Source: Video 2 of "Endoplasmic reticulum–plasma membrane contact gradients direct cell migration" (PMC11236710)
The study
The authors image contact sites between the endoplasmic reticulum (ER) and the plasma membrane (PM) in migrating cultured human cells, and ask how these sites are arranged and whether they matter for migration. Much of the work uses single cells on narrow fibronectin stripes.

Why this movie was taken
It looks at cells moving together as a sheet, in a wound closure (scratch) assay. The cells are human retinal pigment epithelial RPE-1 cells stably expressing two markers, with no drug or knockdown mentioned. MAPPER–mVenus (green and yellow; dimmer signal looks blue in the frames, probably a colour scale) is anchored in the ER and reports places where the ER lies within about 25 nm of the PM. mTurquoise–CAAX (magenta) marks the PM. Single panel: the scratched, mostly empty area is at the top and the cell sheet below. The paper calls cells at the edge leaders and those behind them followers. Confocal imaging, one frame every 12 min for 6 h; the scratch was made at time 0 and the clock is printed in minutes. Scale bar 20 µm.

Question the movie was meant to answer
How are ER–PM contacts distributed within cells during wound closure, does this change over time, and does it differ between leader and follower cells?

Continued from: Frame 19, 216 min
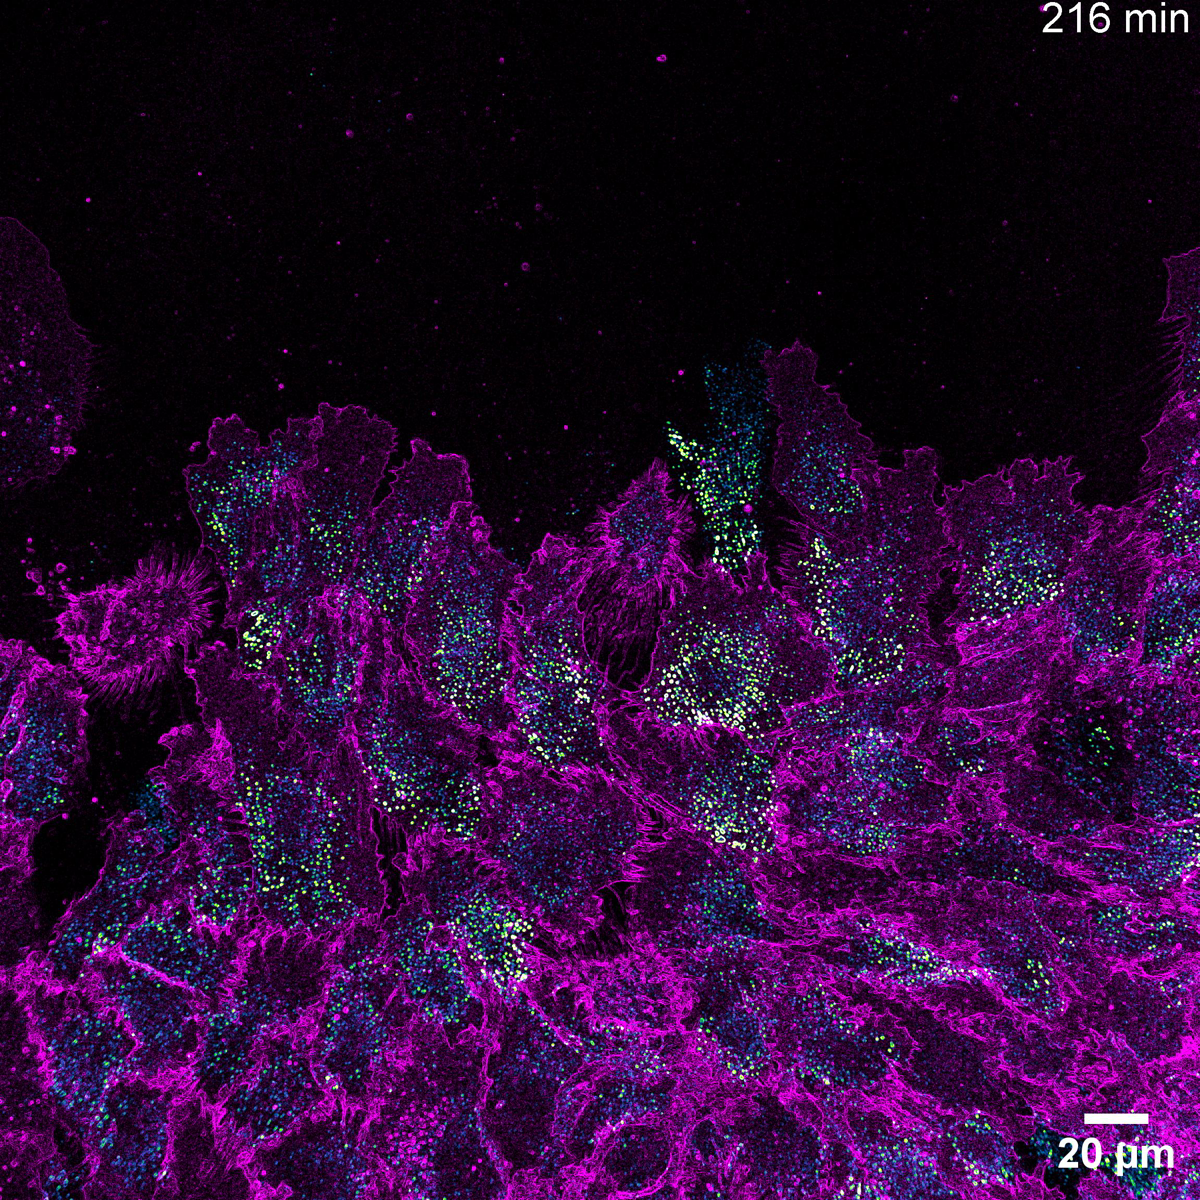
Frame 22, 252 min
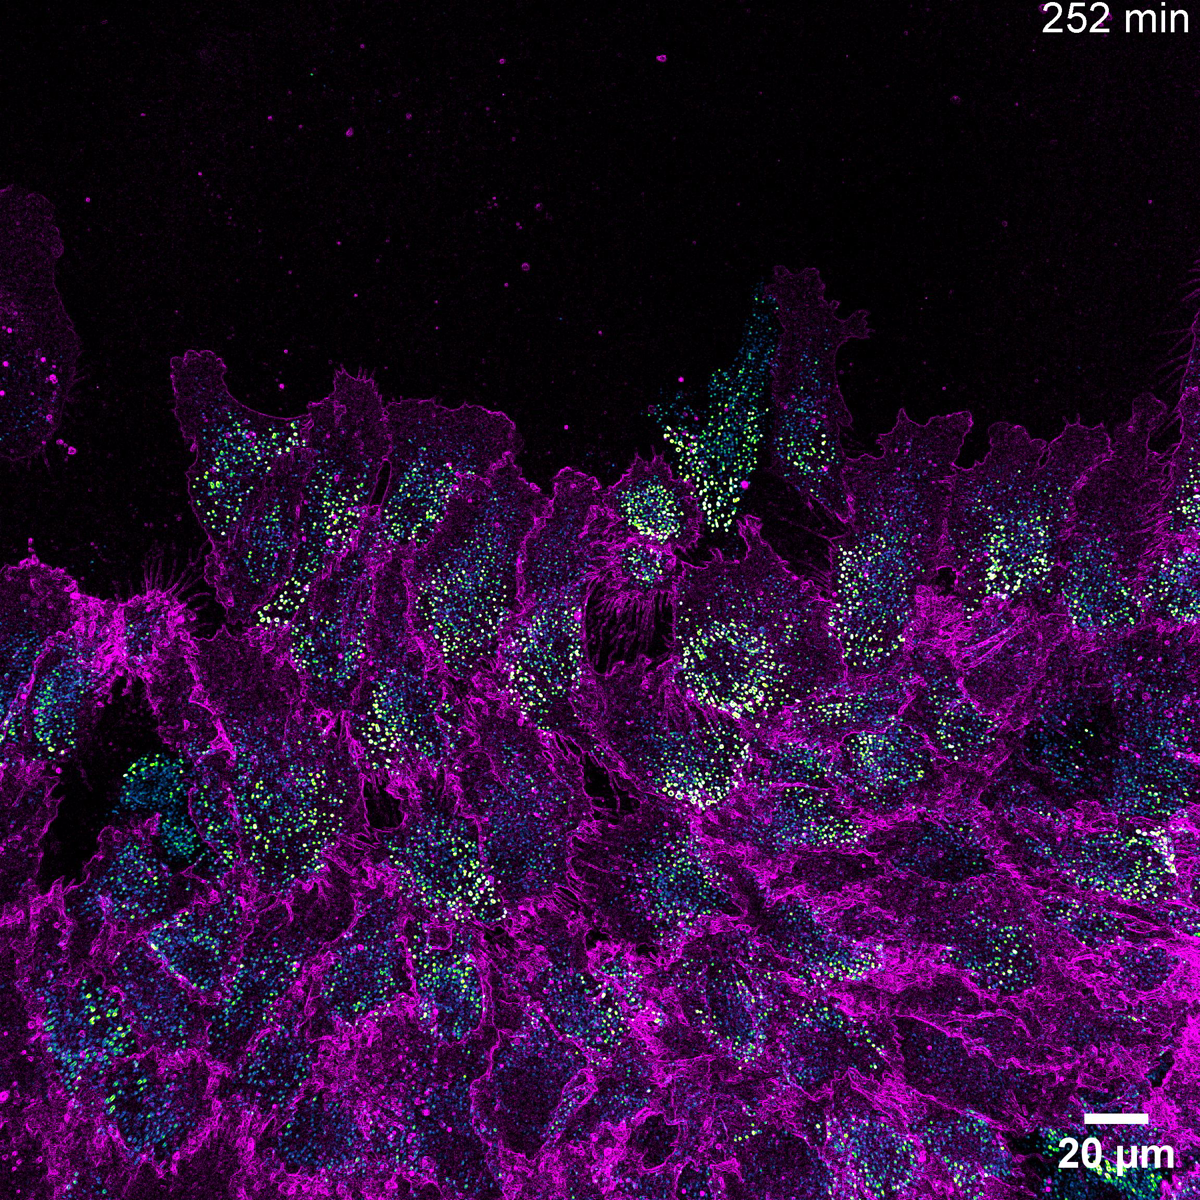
Rounding cells now rejoin the sheet, and contacts return as they re-spread. The leader beside the CAAX-poor cell stays compact at 228 min, regains bright MAPPER puncta by 240, and by 252 has two unequal MAPPER-rich lobes, supporting division and probably daughters re-forming contacts as they flatten, though returning to focus would also brighten them. The follower that compacted deeper in the sheet likewise opens out with fresh puncta. The edge cell beside the persistent opening remains compact and CAAX-dense, with only faint MAPPER and no clear daughters.

Most leaders gain 5–30 µm. The bright central cell, previously enclosed, sends a contact-poor front about 17 µm into space vacated ahead while its ring of puncta stays strongest behind. Several followers also advance with rear crescents, so this polarity does not require a place at the edge. Contacts are also becoming more numerous overall: behind the edge, MAPPER puncta rise from about 63 to 71 per 1000 µm².

In the persistent opening the CAAX-negative patch, after its earlier fading, is plainly two lobes from 228 min, and both brighten. It had probably rounded and divided. The brighter puncta of the lobe facing the opening lie near its visible front, but its membrane edge is unmarked, so a contact-free lamella could be hidden.

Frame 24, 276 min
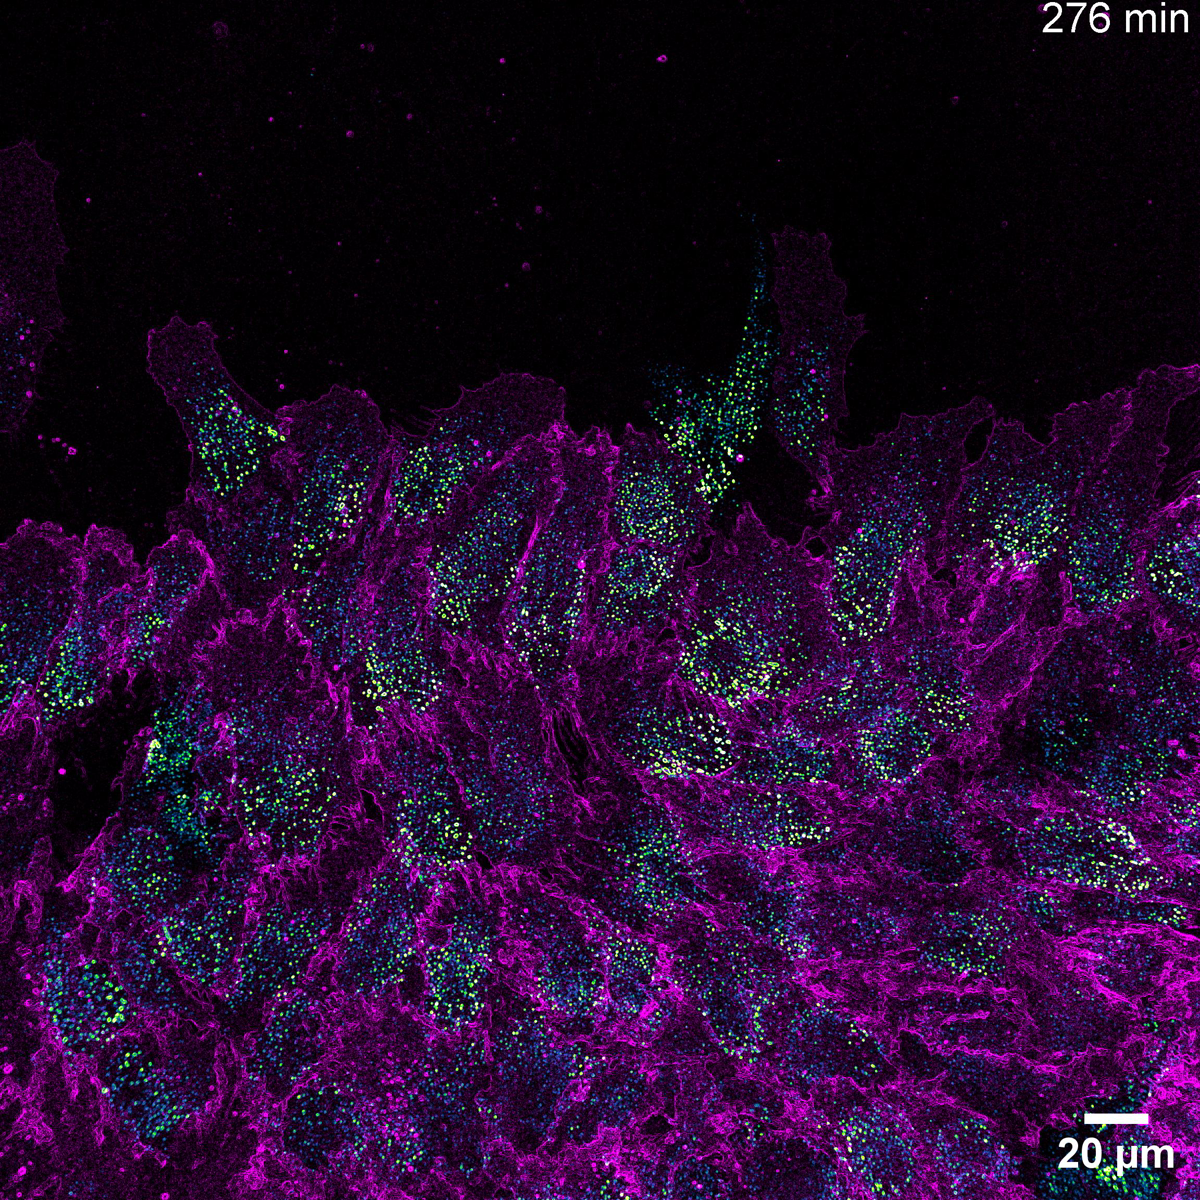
Mitotic cells re-enter the front, and their contacts recover as they flatten. By 264 min the compact edge cell beside the persistent opening has given way to spread edge lobes, and by 276 at least two carry MAPPER puncta, so it had not dropped out for good. This supports division, though a return to focus also contributes. The paired lobes beside the CAAX-poor leader enlarge into puncta-rich cells, probably daughters, and by 264 a follower has mostly filled the fibre-strung space behind them. The deeper follower that had rounded is now two adjoining cells rich in puncta, so division and contact recovery are not confined to the edge.

Contact-rich regions continue to track retraction. A flank leader extends a narrow contact-poor front about 10 µm while its brightest puncta collect in a pulled-in side corner. The CAAX-poor leader thins from a fan to a strand, and puncta there become denser. Its tip gains up to 20 µm, so ER does enter narrow extensions, but its true margin is unseen.

The two CAAX-negative lobes beside the shrinking opening, probably sisters, stretch apart. The leading one extends toward the wound, its brightest cluster now lateral rather than at its front. Followers largely hold their rear crescents.

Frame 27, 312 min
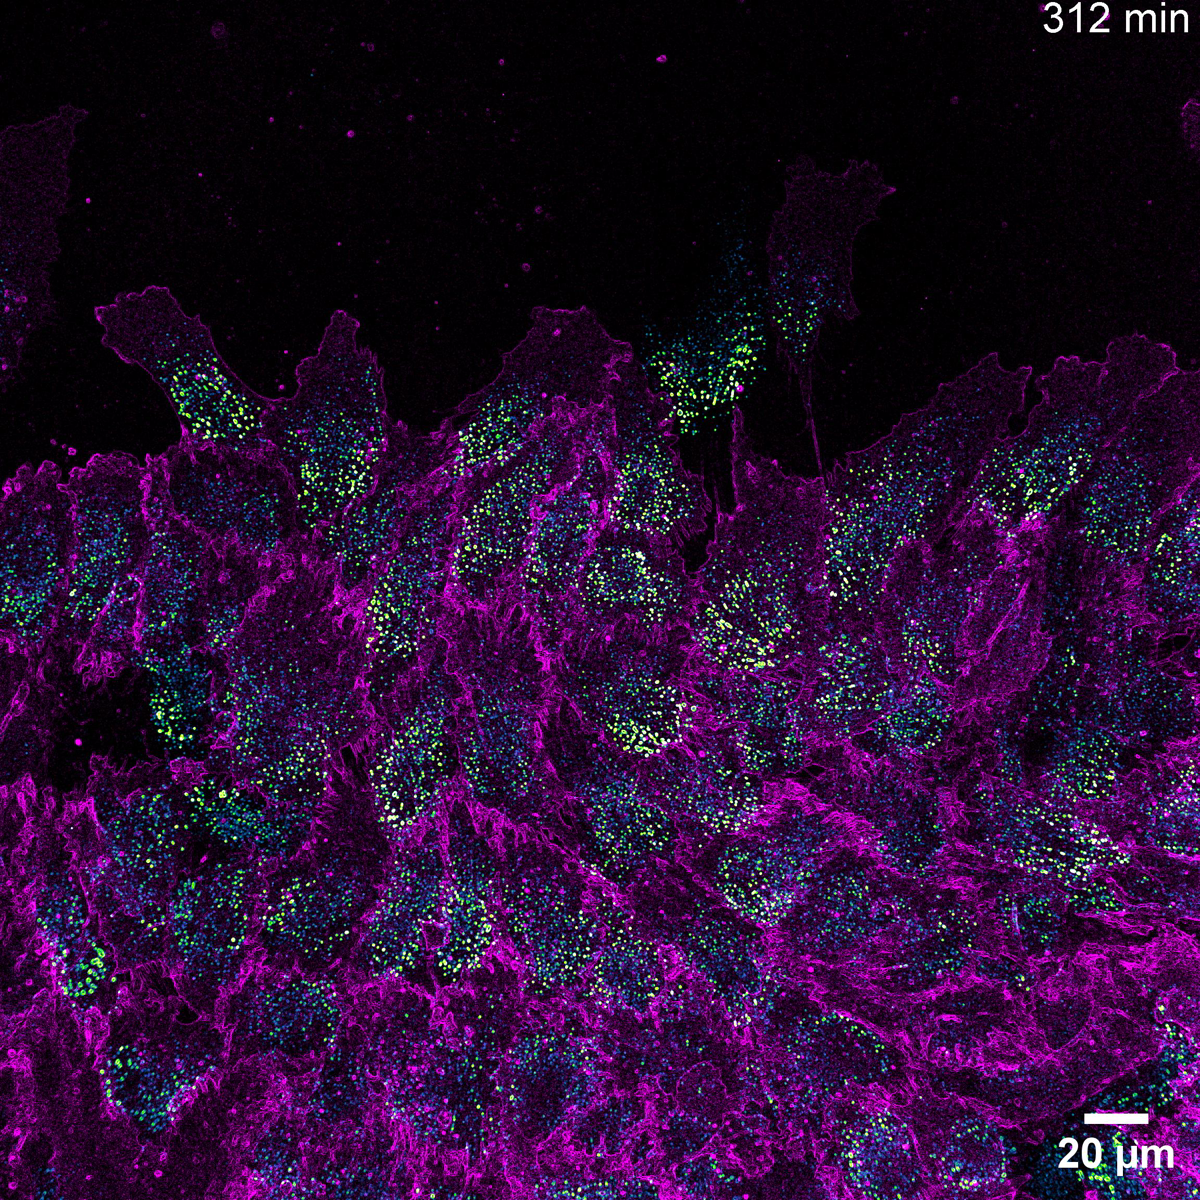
The leaders now move their cell bodies as well as their fronts, and contacts gather where the rear pulls in. The long-standing leader on the far side of the CAAX-poor cell from the dividing pair advances its nearly contact-free lamella about 20 µm while its trailing end narrows to a thin tether and MAPPER puncta brighten in the tapering rear. This cell has led the edge for hours without rounding, so its asymmetry has been held and sharpened during migration, not built afresh after a division.

The CAAX-poor leader loses its forward strand and shortens, carrying its body about 20 µm forward with dim contacts ahead and a bright rear crescent. The bright central cell's ring also shifts toward a denser rear as it advances.

The two CAAX-negative sisters by the shrinking opening separate fully by 288 min and diverge, one toward the wound and the other sideways into the sheet. By 312 min, the wound-facing one has its brightest puncta rearward, the other on its side nearer the opening. Contact position probably follows each cell's own movement rather than the wound's direction, though their membranes remain unseen.

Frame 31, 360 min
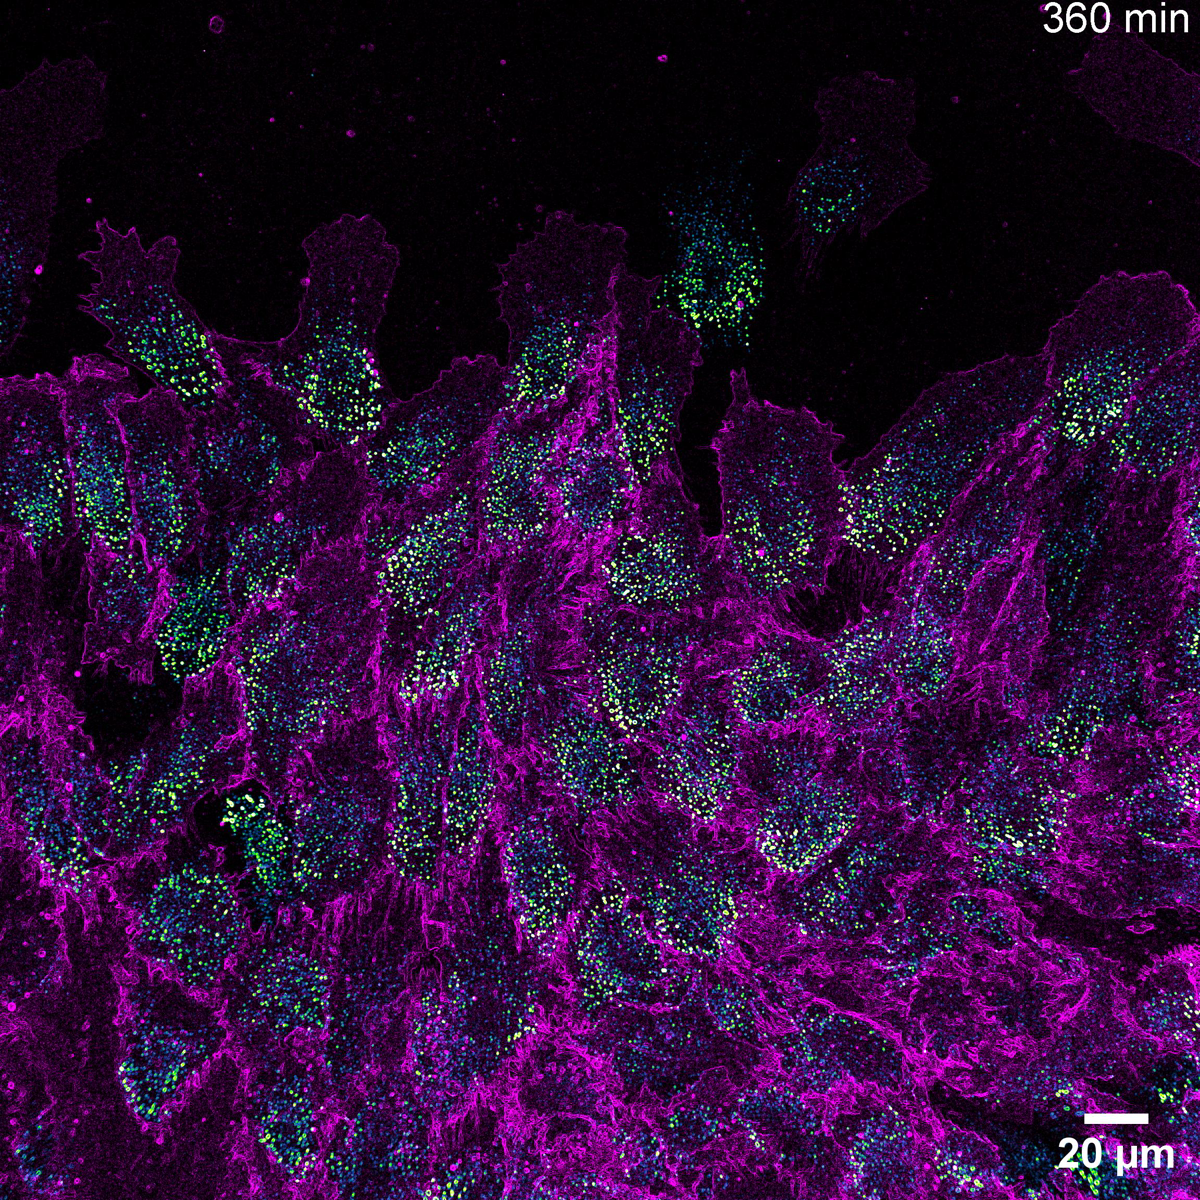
Leaders keep advancing and some break from the sheet, while contacts keep tracking each cell's own rear. Most leaders gain 10–30 µm behind nearly MAPPER-free fronts, one by fanning out a narrow point. The tethered leader loses its tether by about 336 min, and its rear cluster becomes a dimmer ring, so the densest accumulation may depend on active retraction. The CAAX-poor leader moves about 25 µm, keeping its rear crescent at about twice the MAPPER of its front. The bright central cell now leads the local edge, with contacts behind and a fibre-strung space opening in its wake.

Followers show the same link. One withdraws a tail studded with large puncta, which then mostly disperse. Deep in the sheet, however, rings and lateral clusters remain, and the average rearward tilt is weak. The two CAAX-negative cells are suggestive: one advances toward the wound with its brightest puncta behind, while its probable sister shifts about 12 µm, partly sideways and about 8 µm away from the wound, mostly before 336 min, with its brightest puncta on the end it is leaving. Contact polarity thus probably follows movement, not edge position or wound direction, although this is one short displacement in a cell whose membrane is unseen, and correlation alone cannot show that contacts drive migration.

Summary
Each RPE-1 cell holds cortical ER close to the PM at discrete contacts, and these become unevenly placed as the cell polarises to migrate. At 0 min the sheet has a ragged, freshly cut edge; some cells have lopsided MAPPER, but they share no axis. By 48–96 min the margin advances unevenly, and the first clear front–rear differences appear in leaders: broad CAAX-marked fronts with few contacts, and dense puncta in the body and rear. Followers begin to tilt the same way on average from about 72–120 min, plainly by 144–168, and by 216–276 min the arrangement is common in both groups. Contact polarity is dynamic: it sharpens in retracting tails, and contacts nearly disappear in rounding cells before returning with spreading. Contacts also become more numerous: behind the edge, MAPPER puncta roughly double in density (about 38 to 72 per 1000 µm²) while CAAX changes little, though crowding, divisions, reporter level or focus could contribute. By 360 min the edge has moved roughly 50–130 µm along most of its length and about 150 µm on the flanks, some leaders have detached, and contacts still lie behind their fronts. ER lag, local contact loss at the front and rear crowding could all contribute. In the paper's single-cell stripe movie, SEC61β-marked ER reaches close to the front where contacts are sparse, which argues against ER lag as the whole cause.

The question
Partly answered, with a clear qualitative result. Contacts become enriched toward the rear and sparse in advancing fronts. The change over time is visible between 0 min (no shared axis), 96 min (some leaders) and 216–360 min (most front cells). One leader followed throughout goes from less MAPPER in its rear third than its front third at 0 min to 1.4 times more at 48 min and about twice as much from 192 min on. Leaders show it earlier and more plainly, probably because their lamellae are large and unobstructed. Followers develop it too, most strongly around 144–168 min as a population, but less uniformly: deep in the sheet, rings and lateral clusters remain at 360 min. The difference is thus more of timing and degree than kind. Uneven expression, overlapping cells and no general ER marker prevent a precise cell-by-cell comparison, and the movie does not test whether contacts drive migration.

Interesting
1. Contact polarity may follow each cell's own movement, not the wound. Between 312 and 360 min a CAAX-negative cell shifts about 12 µm, partly away from the wound, with its brightest puncta on the end it is leaving. Low confidence: one cell, a short displacement, membrane unseen. Test by steering cells with photoactivatable Rac and measuring contacts against velocity.

2. Contacts are lost as cells enter probable mitosis and return in spreading daughters (252–276 min). In one leader MAPPER halves by 204 min, while the cell is still mostly spread and CAAX is unchanged, and rounding follows by 216 min; a CAAX-negative cell fades and returns as two in a similar way. Fewer MAPPER contacts at metaphase are known in HCT116 cells (PMC12244557). Fairly sure of the order, moderate on mitosis itself. Test with z-stacks, a chromatin marker and a general ER marker, comparing mitotic cells with cells rounded by detachment.

3. Retracting tails and side corners collect large, bright puncta that later dim or disperse (276–360 min). Retraction may build contacts, or simply crowd ER and membrane together. The paper's stripe movies show contacts nearly fixed on the substrate as the cell moves over them, so older contacts could also reach the rear simply by staying put. Fairly sure of the pattern, unsure of the cause. Test by normalising MAPPER to ER and PM signals while inhibiting, or locally activating, RhoA–myosin contraction.

